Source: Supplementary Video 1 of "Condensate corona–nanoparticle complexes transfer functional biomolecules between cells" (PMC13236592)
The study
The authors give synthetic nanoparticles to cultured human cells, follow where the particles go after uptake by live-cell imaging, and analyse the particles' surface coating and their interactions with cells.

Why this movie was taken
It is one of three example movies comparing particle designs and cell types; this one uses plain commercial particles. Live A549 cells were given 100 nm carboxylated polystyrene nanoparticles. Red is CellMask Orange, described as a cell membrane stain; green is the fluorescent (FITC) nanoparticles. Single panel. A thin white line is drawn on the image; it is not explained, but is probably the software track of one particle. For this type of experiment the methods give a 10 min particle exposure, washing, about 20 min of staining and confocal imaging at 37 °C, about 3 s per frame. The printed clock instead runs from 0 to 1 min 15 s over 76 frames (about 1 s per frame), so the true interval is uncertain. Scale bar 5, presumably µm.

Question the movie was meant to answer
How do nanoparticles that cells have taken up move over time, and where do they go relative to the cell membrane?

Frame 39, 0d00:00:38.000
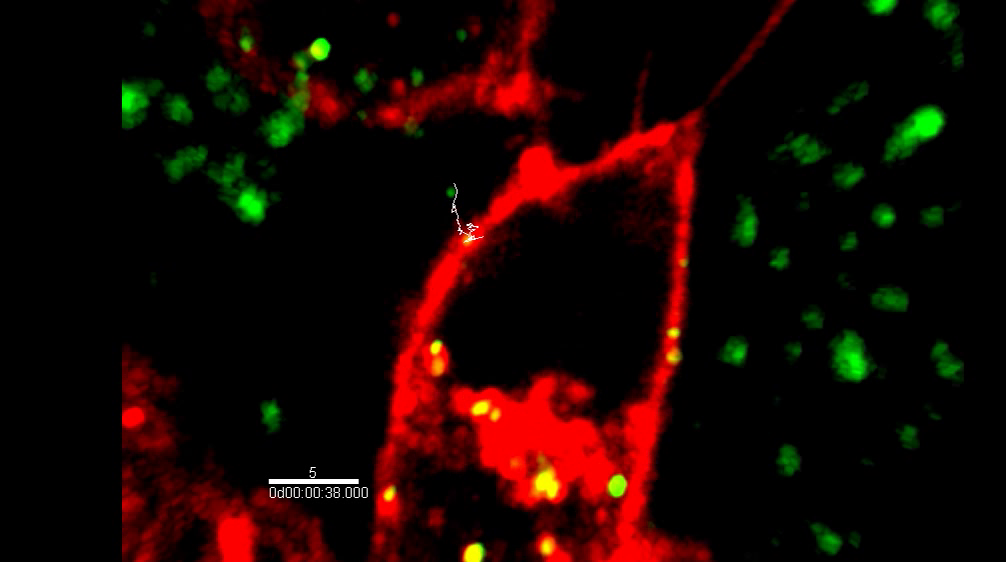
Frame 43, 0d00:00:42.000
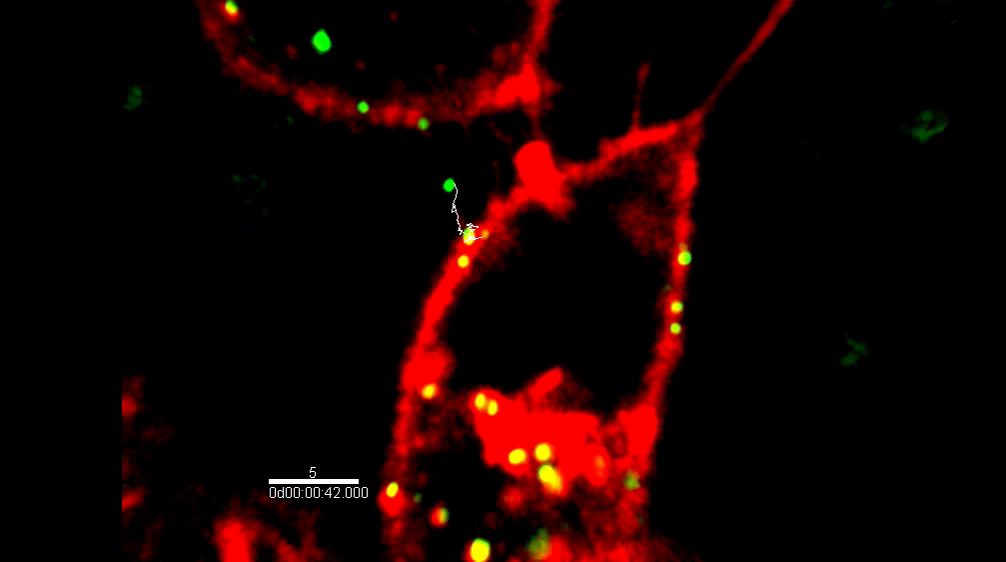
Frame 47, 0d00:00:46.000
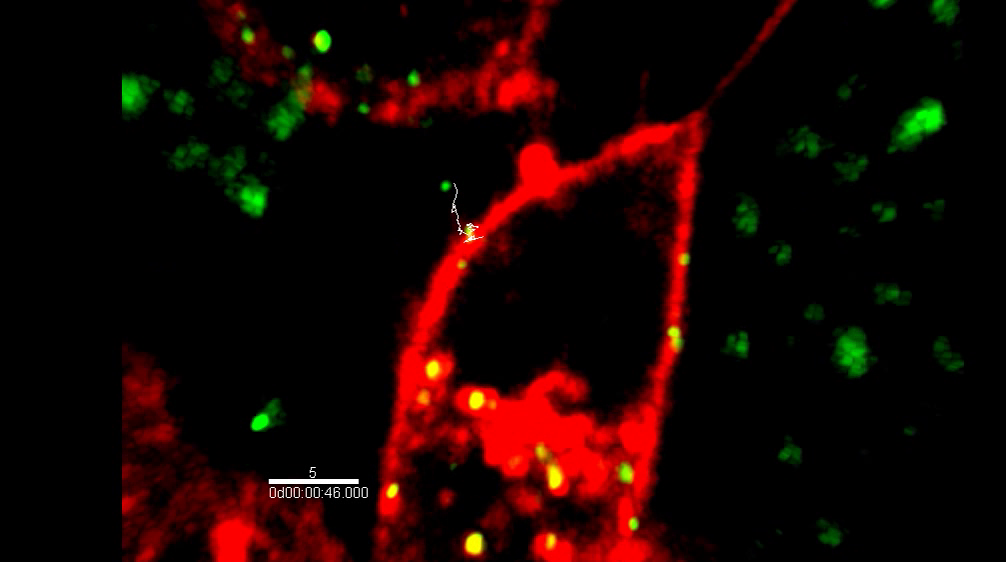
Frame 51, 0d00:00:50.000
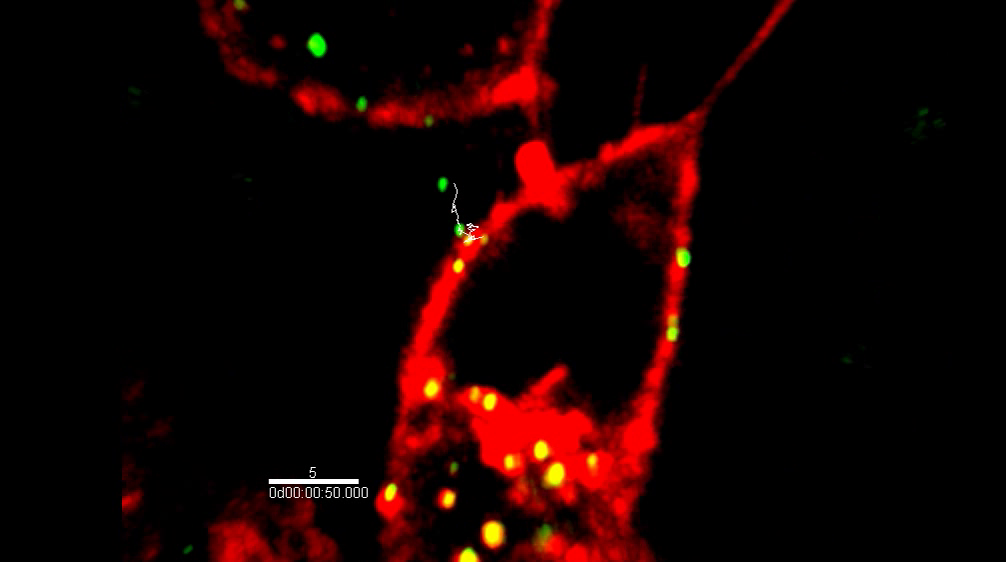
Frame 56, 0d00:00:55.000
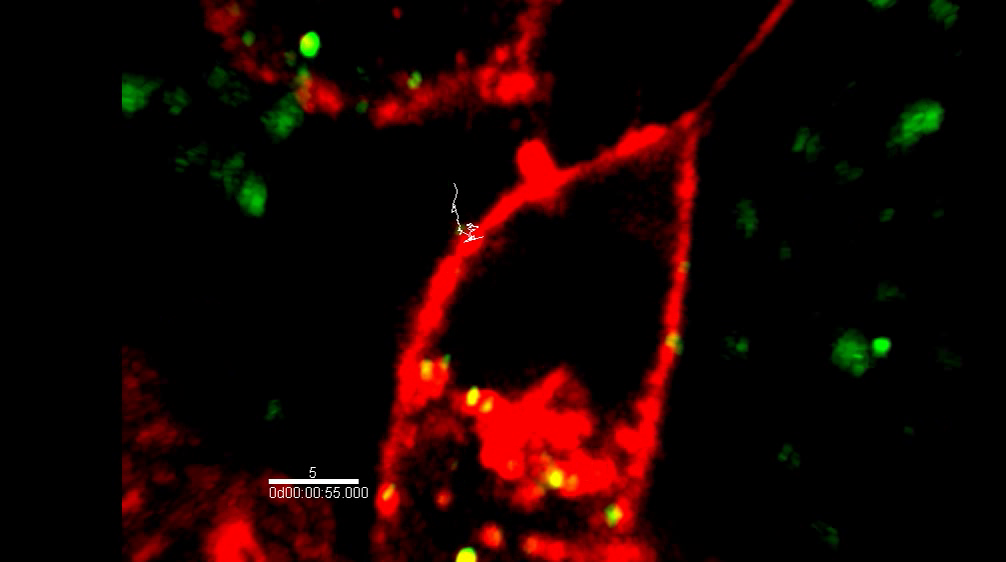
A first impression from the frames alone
Two separate particles outside the border move outward together, toward a withdrawing neighbour. Seen: the outer particle holds its place until about frame 37. It then creeps roughly 2 µm away from the central cell by about frame 67. From about frame 58 the tangle particle moves outward too, and the spacing stays near 2.9 µm for part of the way. A very faint CellMask thread past both was visible around frame 25. Known: particles and viruses can ride filopodia and membrane tethers by actin flow. Inference: both are attached to one thin, mostly undetected tether between the cells. An apparent release would then be surface transfer toward a neighbour, not exocytosis into the medium. Shared motion also fits poorly with independent free diffusion. The outer particle starts first, so the pull may come from the neighbour's side. A common stage drift of about 0.5 µm explains only part of the motion.

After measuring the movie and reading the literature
Two nanoparticles move outward together between two cells
In one movie shown as an example of nanoparticle release, the probable tracked particle and a second particle farther out start moving away from the cell at the same time and speed, which suggests, but does not prove, that both hang on one thin strand between two cells rather than the tracked one floating free.

What could not be tested comes first. The file cannot show whether a strand joins the particles while they move, and a test of the neighbour as the source of the pull came out partly against it.

The movie is captioned as release of an internalised polystyrene particle from an A549 cell. The drawn line ends where the inner of two green particles arrives at frames 74-75, so that is probably the tracked particle. A second lies about 3 µm farther out.

In this 1 pair in 1 movie, outward motion begins together: frame 56 [55-57] for the outer and 57 [55-58] for the inner particle, at 0.120 and 0.114 µm per frame after drift subtraction. Spacing stays between 2.6 and 3.05 µm for frames 50-68, then widens to 3.8 µm. The first reader's 'outer starts first' is not supported: until about frame 55 the outer particle only slides sideways, by about 1 µm.

Steps are small, 0.11-0.16 µm, and both particles are dim when the substrate is in focus, as border particles are. They therefore look bound and lifted off the glass, not free in medium. Beyond a border control, their sideways jitter is coupled (r 0.59, p 0.008), but their y jitter is not clearly so (0.37, p 0.14). A faint red thread above the outer particle exceeds same-frame control boxes in 4 of 5 in-focus early frames. During the movement itself no thread is found apart from one spot in frame 63.

The neighbour's edge does retreat, and correlates with both particles (r 0.93, 0.96), yet two monotonic trends will correlate. Its fast retreat starts at 62-63, about 6 frames late, and the outer particle moves farther than the edge, closing the gap from 3.4 to 3.0 µm. Simple towing by the neighbour is thus only one possibility.

A shared strand remains the best reading, about 0.55; its existence during the movement, its owner and its motor are inferred. Rivals are a thin out-of-plane lamella, actin-driven transport (speed fits published flow only at 3 s per frame) and two attachments moving at once.

The parts of the paper examined, with Figs 1, 4 and 5 and part of the supplement, do not mention the second particle or the neighbour. Particles on protrusions and nanotubes are known. Neither of 2 other release movies shows a pair; in Video 2 the particle leaves with a membrane-positive blob. The value is one caution: in this movie, crossing the stained border need not mean release into the medium.

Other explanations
1) Both on or in an out-of-plane thin lamella or protrusion moved by its own flow. For: same focal height as border particles. Against: the gap is almost black in red at all focal heights seen. About 0.2.
2) Transport along a protrusion by actin flow or extension; this overlaps with the strand reading and needs no neighbour pull. For: 0.12 µm/frame equals 2.4 µm/min if frames are 3 s, within 1.6-2.9 µm/min reported for virus on protrusions. Against: 7 µm/min if frames are 1 s; that published motion is mostly towards the cell body. Interval unknown.
3) Two separate attachments moving at the same time by chance or by a common cause. For: spacing breaks after frame 68, inner steps back at 69-70, outer slides sideways alone earlier. Against: onset and speed match. About 0.2.
4) Drift or focus jitter. Explains the frame-to-frame y correlation. Does not explain the trend: after frame 41 substrate patches vary by about 4 px in y and 5 px in x, versus 24-45 px particle motion in y; drift is interpolated for 51-63.
5) Free diffusion in medium. Steps of 0.1-0.16 µm are far below those expected of a free 100 nm particle (measured steps; expectation is established physics). Exocytosis onto a surface is not excluded.
6) Stuck to glass. Unlikely: moves relative to the substrate and is dim when the substrate is in focus.

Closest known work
Nearest opened: PMC2518865 (passages): HPV-16 pseudovirus on the outside of filopodia and retraction fibres, directed at 1.6-2.9 µm/min, mostly towards the cell and seldom outward. Same: small particles moving along thin protrusions. Different: no pair, no move away from one cell towards another.
PMC7600949 (opened, passages): mesoporous silica nanoparticles on the surface of tunnelling nanotubes between macrophages and cancer cells by SEM, with movement inside or on the outside proposed. Same: nanoparticles on cell-to-cell strands. Different: no paired tracking in time.
PMC9824409 (opened, passages): uptake and exocytosis of 50 and 100 nm polystyrene in A549; context only.
Search results only, not opened: PMC8878036, PMC11257967, PMC11473597.
Left as new: one tracked pair moving outward together in a movie presented as release.

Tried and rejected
Towing by the neighbour as the lead claim: narrowed, because edge onset (62-63) and regression slope (1.27) speak against simple towing. 'Outer starts first': rejected for outward motion. Frame-to-frame y correlation as proof: fails the border control. Red profile along the outer-inner axis: no consistent ridge. Isolated red components: many elsewhere in the gap (output truncated after frame 43). Neighbour cross-correlation hit its search limit after frame 69; edge measurement used instead. Video 3 scale-bar estimate in a check was wrong; no distances from it are used.

